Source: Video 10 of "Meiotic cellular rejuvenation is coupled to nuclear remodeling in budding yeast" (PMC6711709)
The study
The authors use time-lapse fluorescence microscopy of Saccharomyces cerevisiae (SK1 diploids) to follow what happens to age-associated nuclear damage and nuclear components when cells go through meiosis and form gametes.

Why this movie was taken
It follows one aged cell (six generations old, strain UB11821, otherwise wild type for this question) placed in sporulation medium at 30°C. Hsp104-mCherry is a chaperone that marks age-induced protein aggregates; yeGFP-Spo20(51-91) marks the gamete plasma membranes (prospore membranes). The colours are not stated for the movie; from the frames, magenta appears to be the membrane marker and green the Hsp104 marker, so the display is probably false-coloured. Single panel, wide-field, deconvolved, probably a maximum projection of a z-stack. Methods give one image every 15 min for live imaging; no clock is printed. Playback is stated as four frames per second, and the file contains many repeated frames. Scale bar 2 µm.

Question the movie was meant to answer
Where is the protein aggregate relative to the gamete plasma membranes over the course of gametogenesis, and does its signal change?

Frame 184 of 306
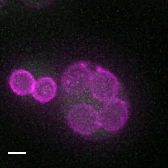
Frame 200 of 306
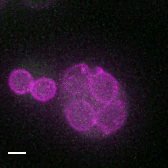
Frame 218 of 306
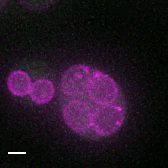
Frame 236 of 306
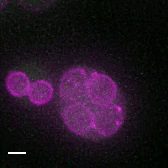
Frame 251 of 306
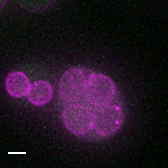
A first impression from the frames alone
The daughter's closed gametes never go through the Spo20 patch and rim-loss stage that the mother's reach about an hour after closure. Seen: the mother's gametes round up by frame 49 and by frame 87 carry bright Spo20 patches, followed by loss of rim contrast. The daughter's round up by frame 174 and stay smooth spheres with clear rims to the end, several times longer than the mother's delay, with no haze in her remnant. Inference: either envelope maturation is stalled or slower in this two-gamete ascus, or the patches need crowding, since the daughter's gametes have room and touch at only one point. The pair is a natural comparison in the same medium and illumination, which argues against bleaching or exposure as the cause of the mother's patches.

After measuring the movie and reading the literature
Two late spores never turned patchy
In one yeast pair, the large aged cell's four spore membranes turned patchy 75 minutes after rounding up, while the attached cell's two spores, made later and more slowly, showed no patches in the 255 minutes recorded; the cause is untested.

First, the limit: this is one two-gamete ascus. No second one exists in the three movies opened, and no closure, wall, vacuole or outer-membrane marker is present with Spo20. The absence of patches is seen; its cause is untested.

A yeast gamete forms inside a double membrane whose outer sheet is later lost (PMC3744438). The first reader noticed that the mother's four gametes pass through a patchy Spo20 stage and the attached cell's two do not.

That holds. The movie is 41 time points at 15 min, matching Fig 6C. The mother's gametes are round at t6 and patched at t11. At a fixed threshold she has no compact spots in 5 of 5 points before t11 and 2-8 in 13 of 13 points from t11 to t23. Video 11's mother has none in 5 of 5 points, then 1-7 in 8 of 8, on the same 75 min schedule. The daughter, round at t23, has none in 18 of 18 points over 255 min, although the detector finds her initiation spots at t13-t15. Her rims do change: signal falls by about 40% and contrast declines gradually.

My preferred reading, about even odds, is that this daughter was slow or stalled before outer-membrane breakdown. She took 150 min from initiation to rounding against 90 in both mothers, and her gametes do not swell as the one well-measured mother gamete does. In the mother, patches drop from 8 to 2 as the aggregate disappears, an event the paper links to vacuolar lysis in 100 cells of another strain (Fig 7). That fits membrane exposed to the mother's cytoplasm.

Several results go against this or weaken it. Slowness alone predicts patches near 125 min. Diffuse Hsp104 in the remnant does not fall when patches clear in either mother, so lysis is not independently shown. A few spots survive until t36. The rim-contrast drop rests on one of four mother gametes. Her unlysed remnant is no evidence, because follow-up is 15 min shorter than the mother's clearance delay.

The reader's claim that the pair excludes bleaching or exposure is too strong: exposure alone does not create patches, but she rounded after 23 imaging rounds against six, so light damage or spent medium may have stalled her. Crowding is possible; patch position was judged by eye only. Odd ring-and-bulge shapes leave defective or unclosed membranes open.

The paper shows patches unremarked in Fig 6C-D and in an mKate strain, crops the daughter, and scores two-membrane cells only when fixed. A modest lead: time many two- and four-gamete asci with a wall dye and a low-light control.

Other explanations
1. Accumulated light or exhausted medium stalls her (0.2). For: she reached rounding after 23 imaging rounds, the mother after 6. Against: the mother goes on changing to t40. Untested.

2. Patches need crowding or wall contact (0.15). For: many patches lie at contacts or by the wall (a check images, judged by eye, not counted). Against: some appear over gamete faces in both mothers, though in a projection this could be overlap; her own contact shows no lasting blob.

3. Defective or unclosed membranes (0.15). For: ring-plus-bulge shapes at t19-t21, a transient third initiation spot at t14. No closure marker, so untested.

4. Hidden by projection, focus or bleaching (<0.05). Projection of 8 sections 1 um apart; rims sharp; daughter saturation 0-0.6%.

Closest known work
Nearest: PMC3744438 (opened at passages). Same: the outer membrane disappears after closure and beta-glucan deposition. Left as new: only the timing in 2 mothers (75 min from rounding to patches) and one two-gamete ascus without patches for 255 min. The identity of patching with outer-membrane loss is my inference, not that paper's statement.
PMC10890087 (passages): closure and why two-spore asci form; no post-closure patch timing seen.
PMC7828665 (passages): Spo20 marker and Smk1/Ssp2 in late membrane development.
PMC2743993 (passages): spore wall permeability screen.
PMC5753156 (passages): later wall maturation over days.
PMC539034: not available, unread.

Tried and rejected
Diffuse Hsp104 in the remnant as a lysis readout: rejected, since it does not drop in either mother when patches clear; her parallel fading (29 to 21) therefore says nothing about lysis. Lack of remnant clearance as a stall: also uninformative, since follow-up (255 min) is shorter than the mother's 270. Rim profiles of M2 and M3: fits slipped; replaced by the whole-ascus blob score and count. Video 11's attached cell as a second dyad: becomes diffuse with puncta, no gametes. Videos 12 and 13: no membrane marker. My searches returned no single-ascus patch-timing study, but they covered only titles and abstracts of open papers.

